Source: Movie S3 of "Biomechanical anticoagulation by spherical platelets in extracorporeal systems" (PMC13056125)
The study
The authors compare normal, disc-shaped human platelets with platelets made spherical by the microtubule drug colchicine. They perfuse blood through an H-shaped microfluidic chip: a blood channel (albumin-coated) and a buffer channel (collagen-coated) are joined by a collagen-coated vertical channel that imitates a vascular wound. Blood enters at 4.5 µL/min (shear rate 600 per s in the blood channel) and buffer at 1 µL/min.

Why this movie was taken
It shows the untreated, discoid condition; a companion movie shows spherical platelets. Platelets in the vertical channel were viewed with an inverted microscope. Green fluorescence marks platelets; the paper uses the dye DiOC6 for platelets elsewhere, but the dye is not stated for this movie. Single panel; in the matching figure the channel surface is on the right side of the image. No clock or scale bar is visible in the two frames supplied; frame interval and playback speed are not stated (the matching figure uses images 1 s apart).

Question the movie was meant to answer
How do individual discoid platelets move when they are near the channel surface, and does their motion change over time?

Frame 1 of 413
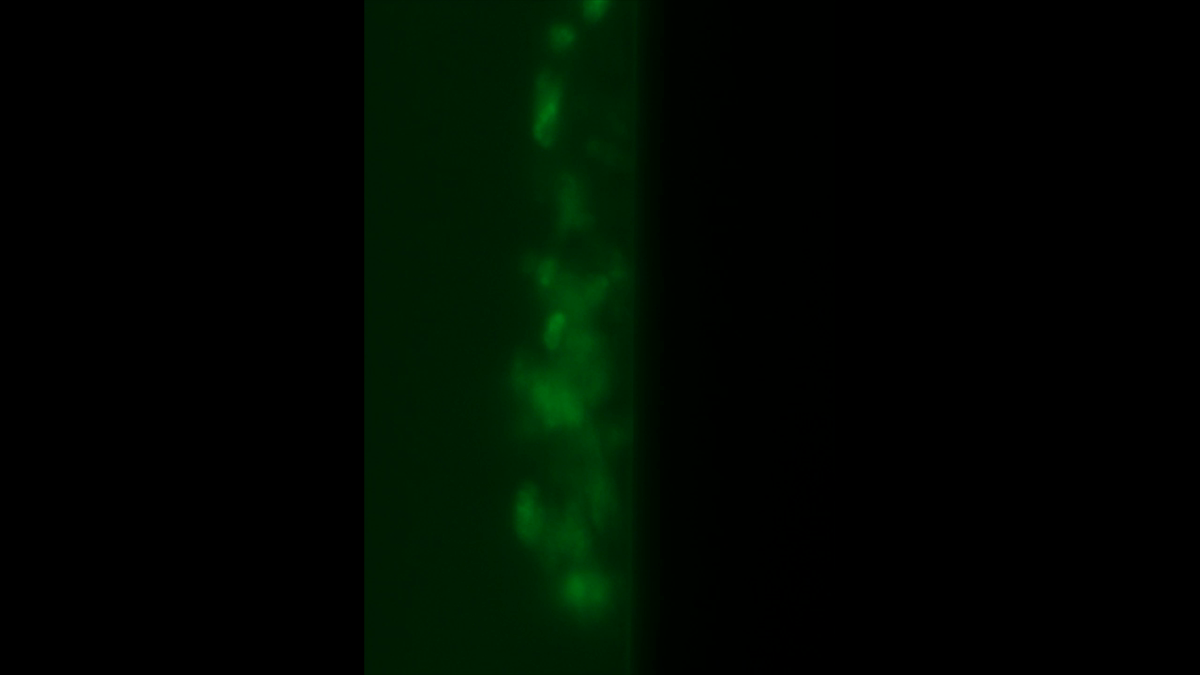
Human platelets here meet a collagen-coated channel that stands in for a wounded vessel wall. A resting platelet is held as a flat disc by a coiled microtubule band beneath its membrane, the structure colchicine removes in the companion condition. In flowing blood, red cells generally push platelets toward the wall. There, GPIb catches von Willebrand factor bound to collagen, GPVI senses the collagen, and activated integrins, chiefly αIIbβ3, then make adhesion firm and link platelets together. Shape should matter just before capture: a disc in shear can flip end over end, sweeping its rim toward the wall, whereas a sphere rotates without changing its reach. The movie asks whether discs near the surface do this, and whether their motion changes with time.

At the start, platelets already occupy a band beside the channel surface, while the lumen farther away holds almost none in view. Several show elongated profiles lying roughly along the wall, as expected of discs seen nearly edge-on, although a short row of platelets or motion blur could look similar. The diffuse patches between them are probably platelets or small aggregates at other depths. Many sit slightly off the wall, so they may be tethered to other platelets or still moving; one frame cannot distinguish these.

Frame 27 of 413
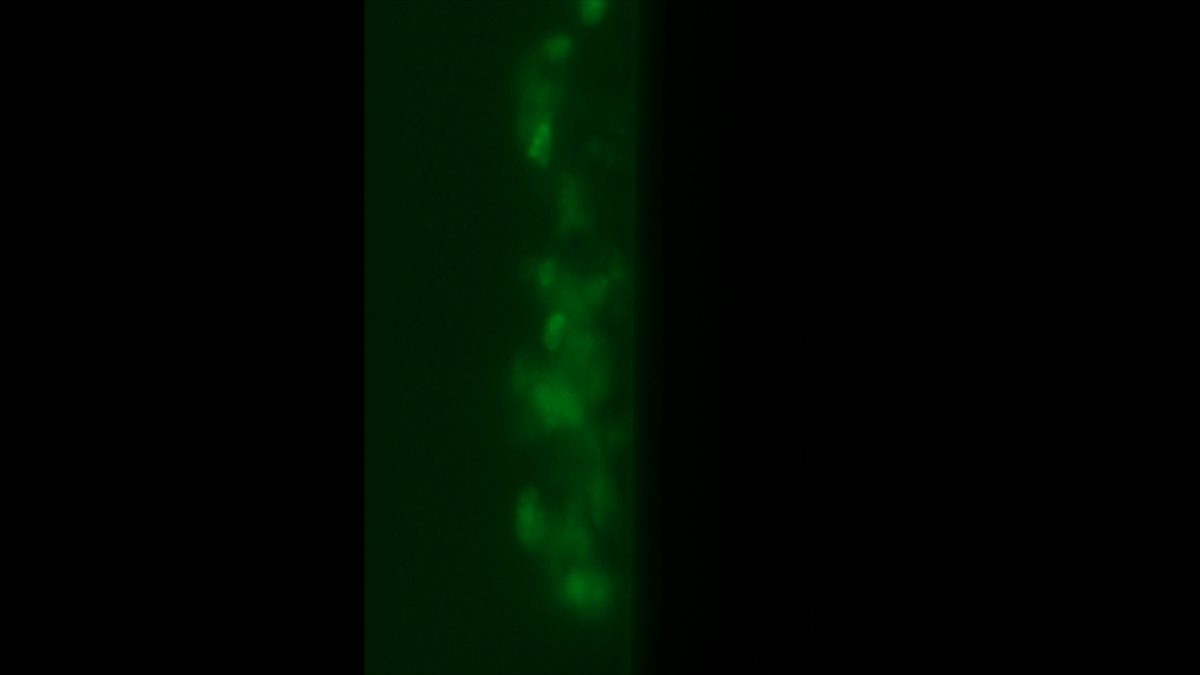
Most of these platelets are now clearly held: the central cluster and its neighbours along the wall keep their places and outlines, which settles the earlier doubt about whether they were still drifting. Bonds through collagen, von Willebrand factor or αIIbβ3 probably bear the drag, though the movie does not show which.

One elongated profile on the lumen side of the band behaves differently. It creeps steadily along the wall, probably downstream, by roughly half its length, and a rounder platelet behind it shifts the same way by less than half as much. Such gradual travel suggests brief bonds, as in GPIb–von Willebrand factor translocation, rather than free flow. As its bright front part advances, its dim rear part lags and becomes a separate small profile. What looked like one long cell was therefore probably two overlapping platelets slipping at different rates, although a tilting disc or a strand drawn out behind a single cell could look similar. The diffuse signal growing behind it late in the interval may be another platelet arriving out of focus. No complete flip is visible.

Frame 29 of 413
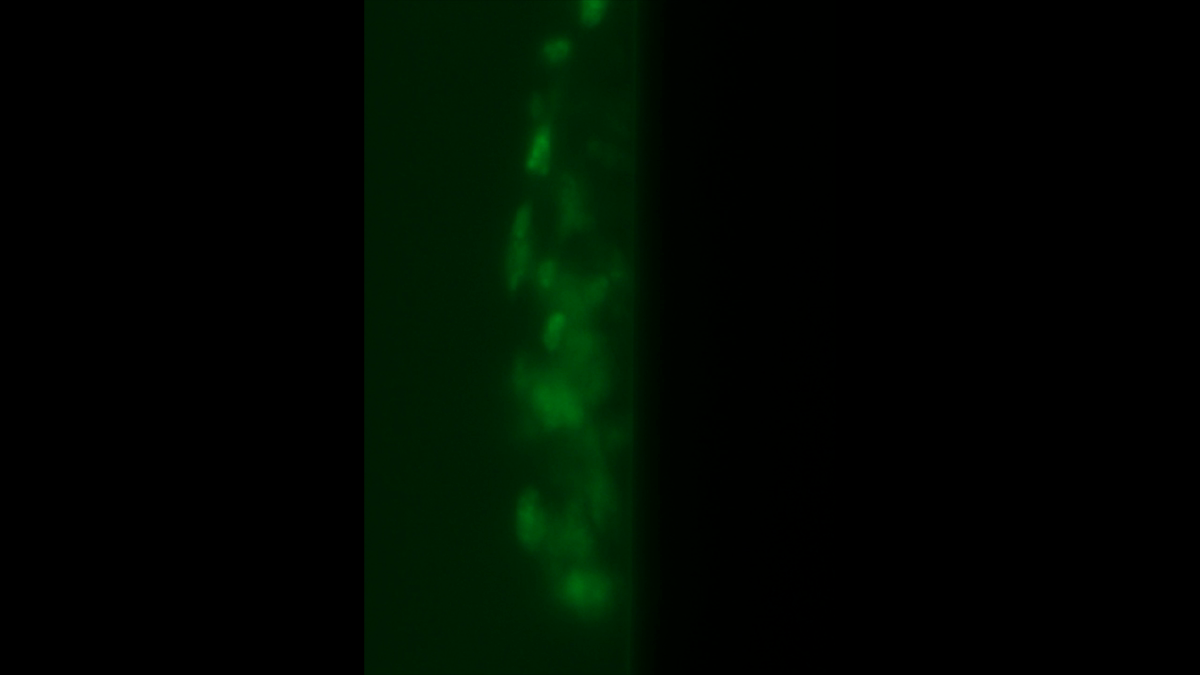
A platelet or small platelet group is now sliding over the lumen side of the attached layer, much faster than the creeping cell. The diffuse signal behind that cell has largely gone, and a long, thin profile lies several platelet lengths further along the wall. This fits the earlier guess of an out-of-focus arrival and the presumed flow direction, although two frames cannot prove it is the same object. It is more than twice as long as its neighbour and looks segmented, so it could be two discs in line, or one nearly edge-on disc smeared by motion. Staying outside the layer, it has probably formed few lasting bonds.

The creeping platelet moves on as a unit, both ends advancing by about a third of its length, so nothing here suggests that it rocks on a tether. That is about three times its usual step, so part of the recording may be missing and the newcomer may have had longer to travel than two frames imply. The small profile behind the creeper can be seen again now that the diffuse signal has cleared. The cluster downstream holds firm.

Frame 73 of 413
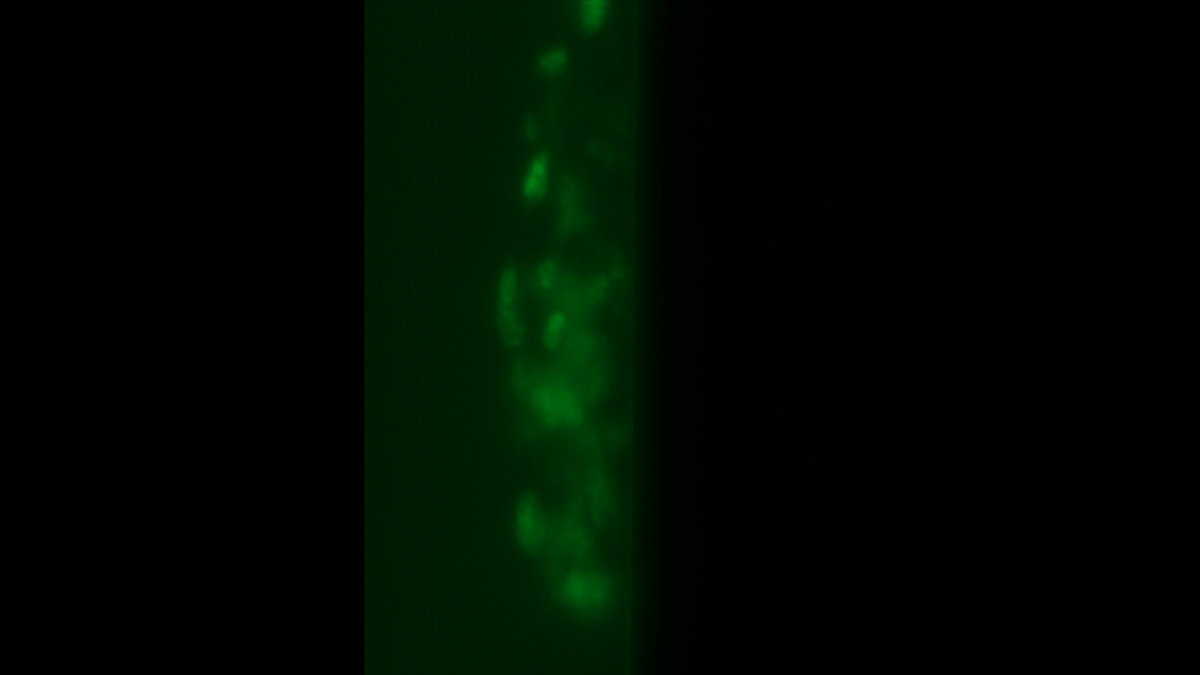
The long platelet, or platelet pair, is now creeping along the outside of the attached layer, taking the whole interval to cover less than its own length. If it is the fast arrival seen earlier, it has been slowed sharply, probably by short-lived bonds to attached platelets. When it arrived it moved roughly ten times as far as the first creeper, and now it moves only about twice as far; a gap in the recording would lengthen both steps and cannot by itself explain that change. Its length and segmented look persist at this slow speed, which argues against my earlier motion-smear reading; two discs in line remains possible.

As it travels, its trailing end swings out into the lumen and its leading end turns wallward. That is the sense in which shear would rotate a disc if flow runs along its travel, but the turn is small and could simply follow the layer's contour.

The first creeper advances about half as far, and its smaller neighbour keeps pace, while the central cluster stays put. Faster outer travel fits stronger drag, fewer bonds, or both.

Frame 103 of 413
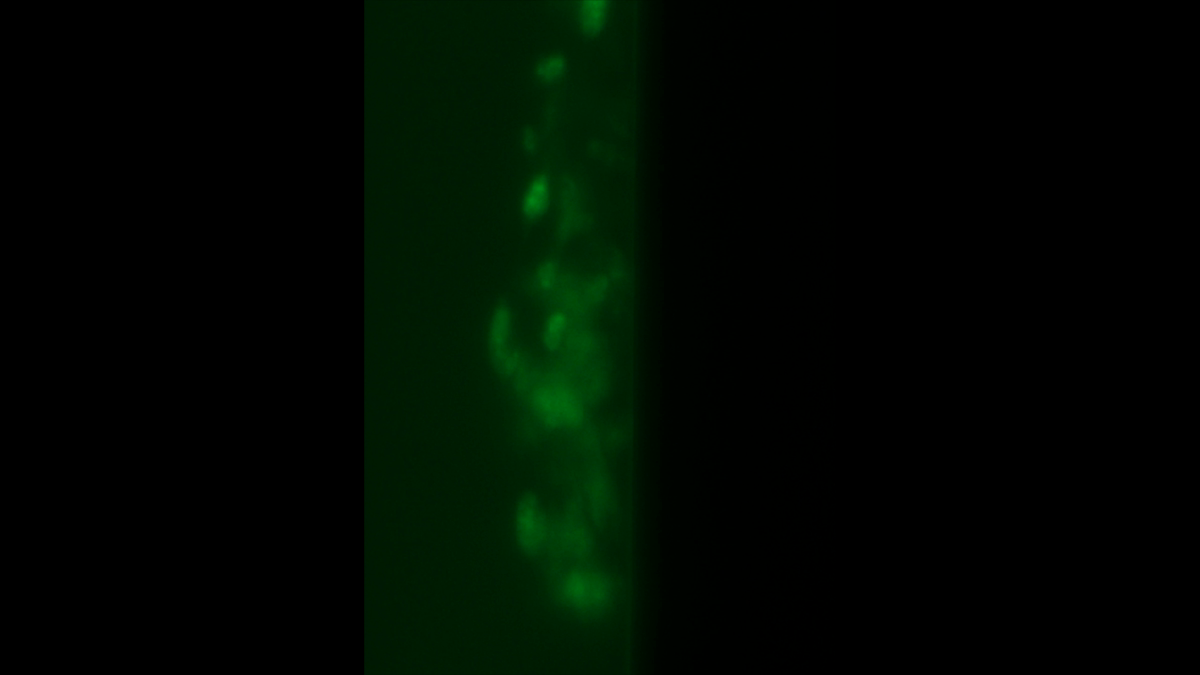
The long outer platelet pair is now running up against the attached cluster and bending as it does so. Its trailing half advances about half the pair's length, while its leading end moves less, turning wallward until it meets the cluster's lumen-side edge. The middle bulges into the lumen, so a straight profile becomes a bent one. A single stiff disc held by its microtubule band should not fold this way. The bend therefore strengthens the two-discs-in-line reading, with the platelets hinged where they join. New contacts, perhaps αIIbβ3–fibrinogen or GPIb–von Willebrand factor bridges, may be slowing the front while drag pushes the rear, although overlap at different depths could mimic contact.

Upstream, the first creeper advances about half as far as the pair's rear, its smaller neighbour now lags behind it, and the next platelet upstream creeps least. These unequal speeds suggest each slips on its own bonds. The cluster holds, and no platelet flips.

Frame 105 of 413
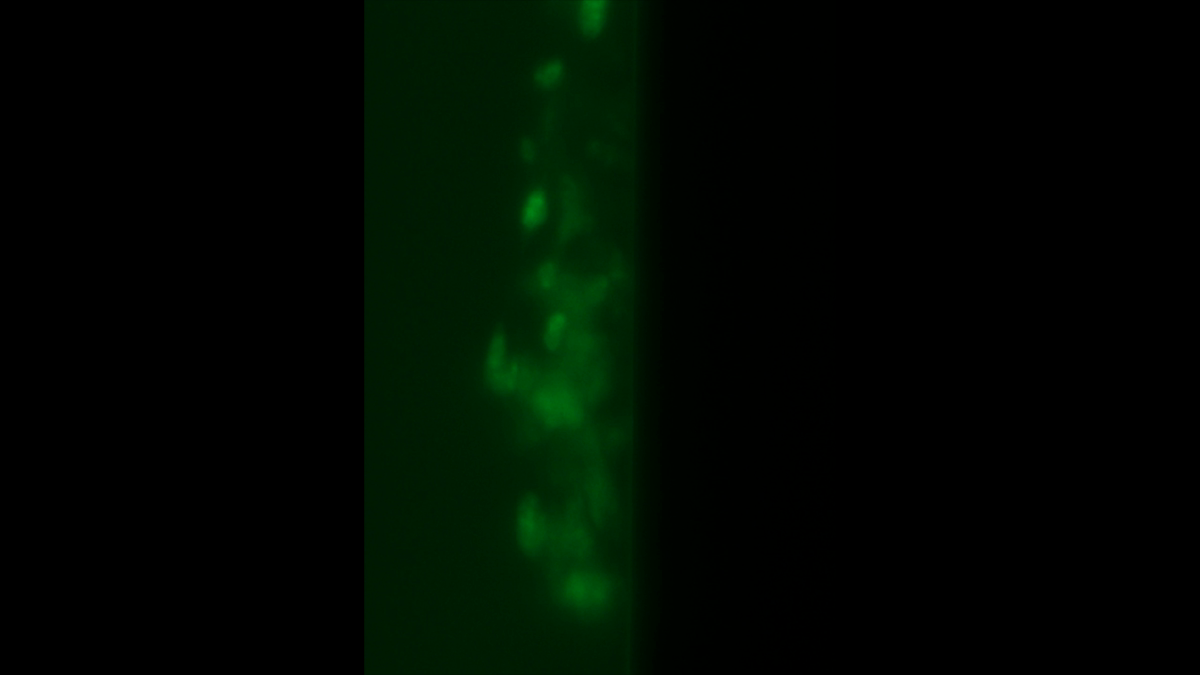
The long platelet pair is folding against the attached cluster. Its trailing half advances by roughly a third of the earlier profile, while its wallward end stays joined to the cluster's edge. The bend is pushed downstream and slightly into the lumen, turning the shallow curve into a tight hook. Shear probably drives the free half over a front held by new bonds, and the front part turns in the sense expected for a flip. The sharper fold supports two hinged discs, although a single deformed platelet or an overlapping cluster cell remains possible; no flip is complete.

The upstream creepers also step forward together, the first creeper again about half as far as the pair's rear and the others less, while the cluster holds. Each covers about four times its usual step at once, so part of the recording is probably missing here and the fold need not have been sudden. The relative speeds still fit stronger drag on the outermost platelets.

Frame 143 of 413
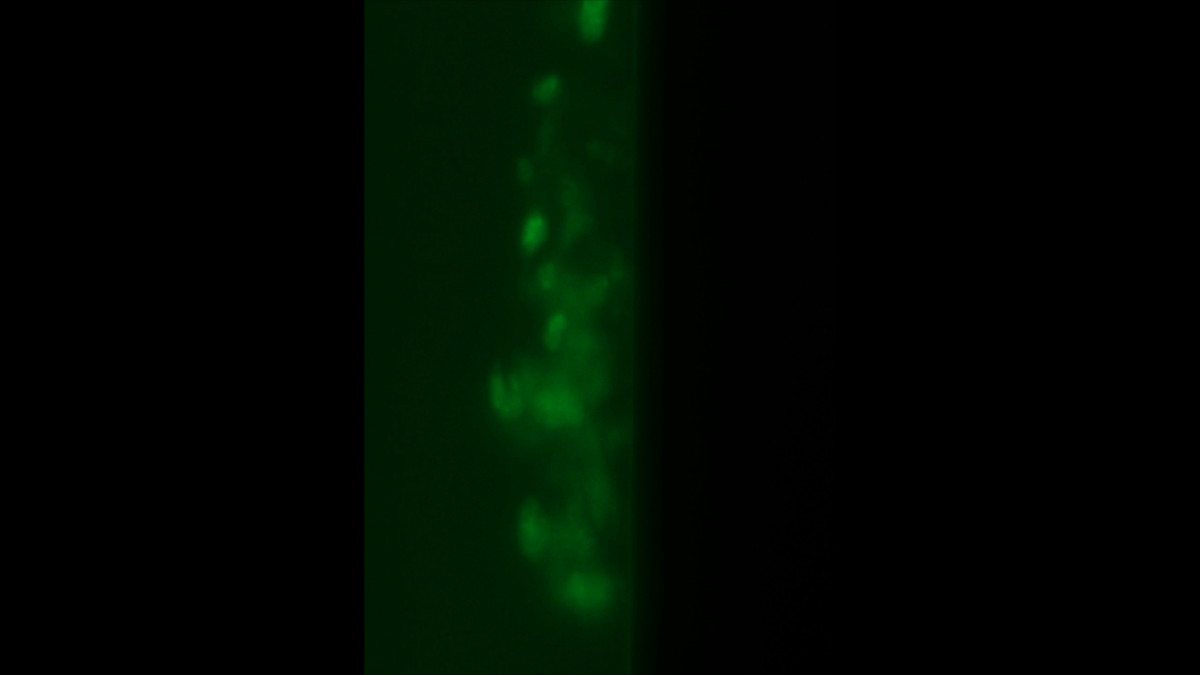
The folded platelet pair is now closing into a U at the cluster's edge. Its trailing arm slides downstream by over half its own length, and the bend advances somewhat less, so that arm looks shorter. The wallward arm now points back upstream from the bend toward the cluster. Drag on the free half probably swings the wallward half about a tether at its far end, a partial flip in the sense shear predicts. Two hinged discs fit best, but one deformed disc or a tilted disc's rim could look similar; there is no complete flip.

The first creeper advances more than half its length and nearly reaches the stationary platelet ahead, while its smaller neighbour keeps pace. The next platelet upstream moves less and the cluster holds, consistent with differing bond support. These cells travel in small, fairly even steps, so the pair closes gradually here rather than in one jump.

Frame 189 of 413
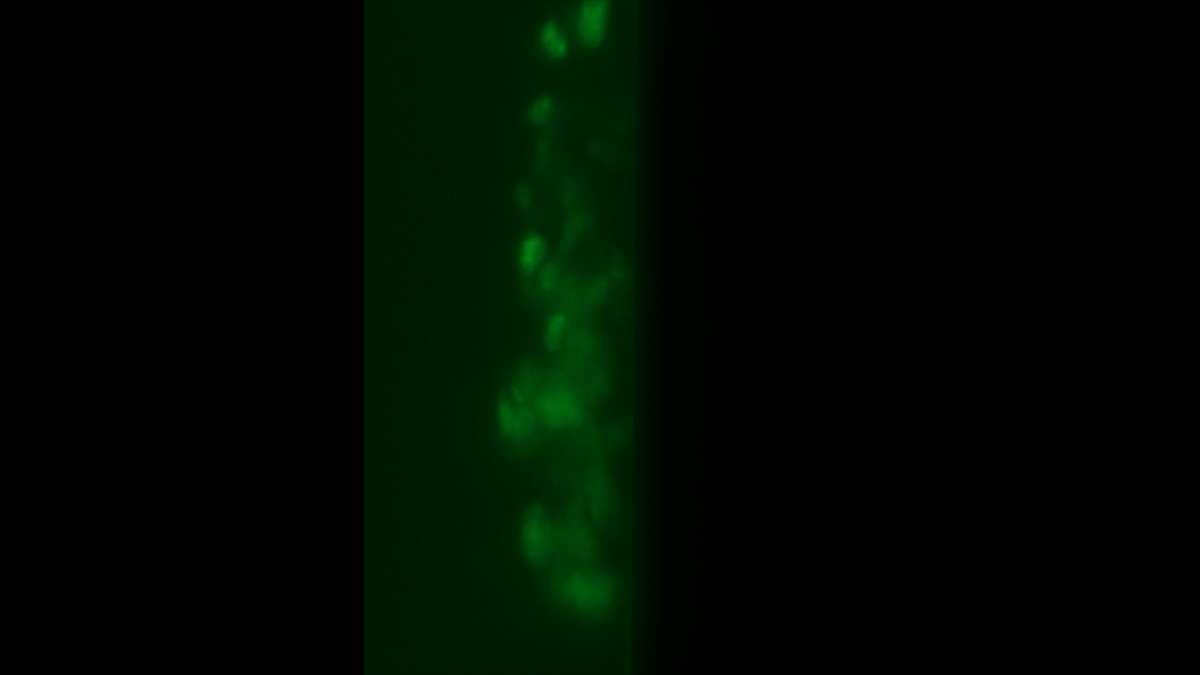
The outermost platelets are now creeping downstream at nearly the same pace, while the central cluster holds. The first creeper advances about two-thirds of its length and begins passing a stationary platelet on its lumen side. The smaller neighbour and the next platelet upstream cover about as much ground, and so does the folded pair. This shared rate weakens my earlier emphasis on unequal bond support: similar drag, or links between these platelets, could set a common pace. A large platelet at the lumen edge near the layer's downstream end has crept too, by about a third of its length since the start, so not every platelet that looks held is fixed.

The folded pair's outer arm keeps sliding past the wallward arm and shifts toward the cluster, so the U becomes more compact. Shear is probably laying the free platelet over its tethered partner, but no complete flip is visible.

Upstream, a new platelet appears abruptly beside a nearly stationary one. It first looks broad and rounded, then narrows as it creeps, with its leading end tilted wallward, so the disc is probably turning from nearly face-on toward edge-on. This fits rapid delivery followed by capture through short-lived bonds, perhaps GPIb–von Willebrand factor, though arrival from another depth is possible.

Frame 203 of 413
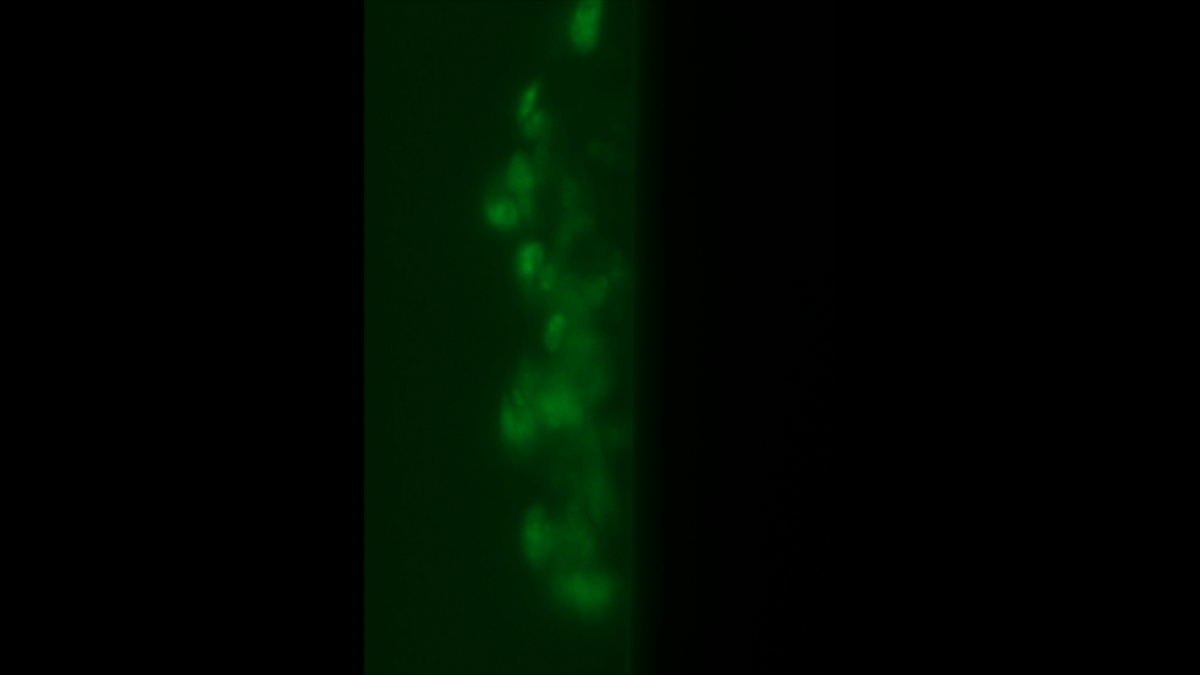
The newly captured upstream platelet now makes the movie's clearest rigid flip-like turn. Its leading end starts tilted wallward; its step lengthens as the cell turns crosswise and looks briefly bent, and in the next image it lies about a body length downstream with its leading end tilted lumenward. The lumen-side end has thus swung forward over the wallward end, as shear would turn a disc pivoting on a short-lived tether, perhaps GPIb–von Willebrand factor. In other work, transient bonds of this kind let platelets flip and pause on a von Willebrand factor surface [PMC4084525]. The long step leaves its identity slightly uncertain, and the turn falls short of a full half-rotation. It then creeps on, narrowing to a thin, nearly edge-on profile beside a slower platelet.

Just downstream, a larger platelet profile appears and immediately creeps, and a rounder one joins its lumen side. The larger one arrives over the first creeper's faint small neighbour, which it partly hides. The round cell may be a disc seen nearly face-on, and attached platelets are probably catching new ones, though arrival from another depth is possible.

The first creeper and folded pair advance only slightly, while the central cluster holds.

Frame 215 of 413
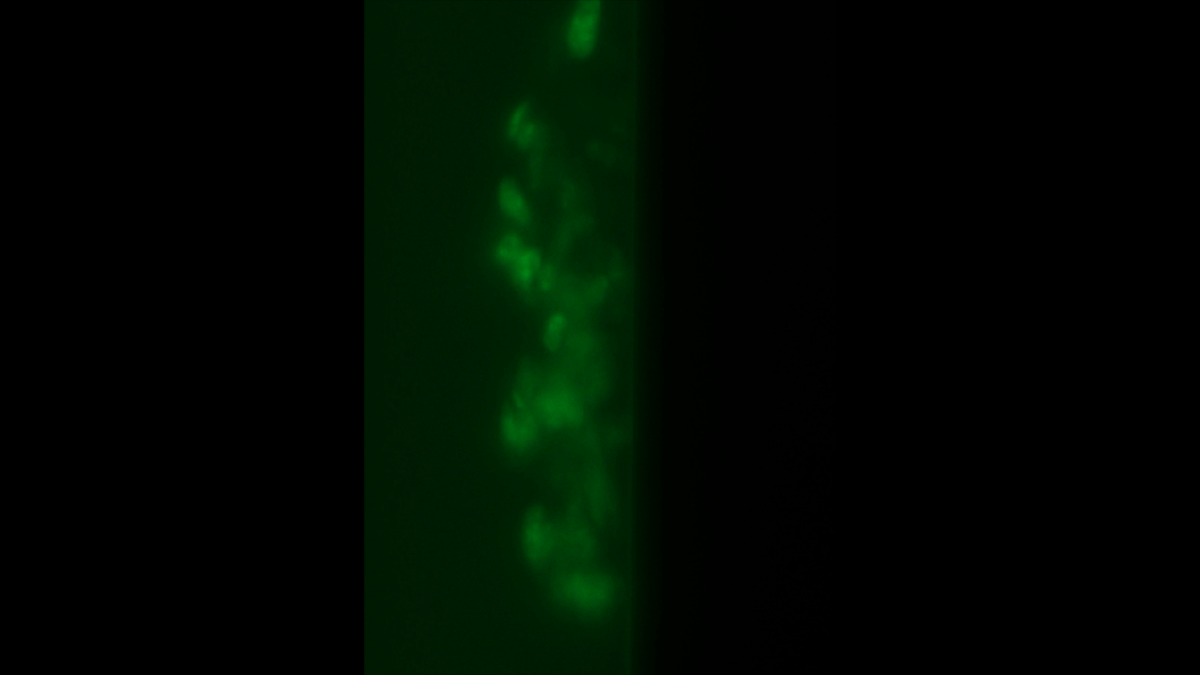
The outer platelets are now catching up with slower cells and bunching along the attached layer. The round platelet leads: it travels about its own diameter downstream, drifts wallward, takes smaller steps and meets the first creeper, which advances only slightly. New bonds, perhaps αIIbβ3–fibrinogen or GPIb–von Willebrand factor, may be braking it, although overlap in depth could mimic contact.

Behind it, the larger platelet creeps on while its outline becomes tilted, leading end wallward and trailing end lumenward. Shear turns a disc in this sense, so this may be the start of a flip. However, the faint wallward tip lies where the first creeper's small neighbour should be, so the tilt may be one platelet sliding over another. The thin, edge-on platelet shows no further flip; keeping its tilt, it draws alongside its slower neighbour.

The elongated platelet at the upstream edge, in view since the start, now creeps about four times faster than before, so new motion starts among platelets that had been nearly still. The folded pair barely advances and the central cluster holds. Each recorded image is held for several frames, so the pauses between steps should not be read as sticking.

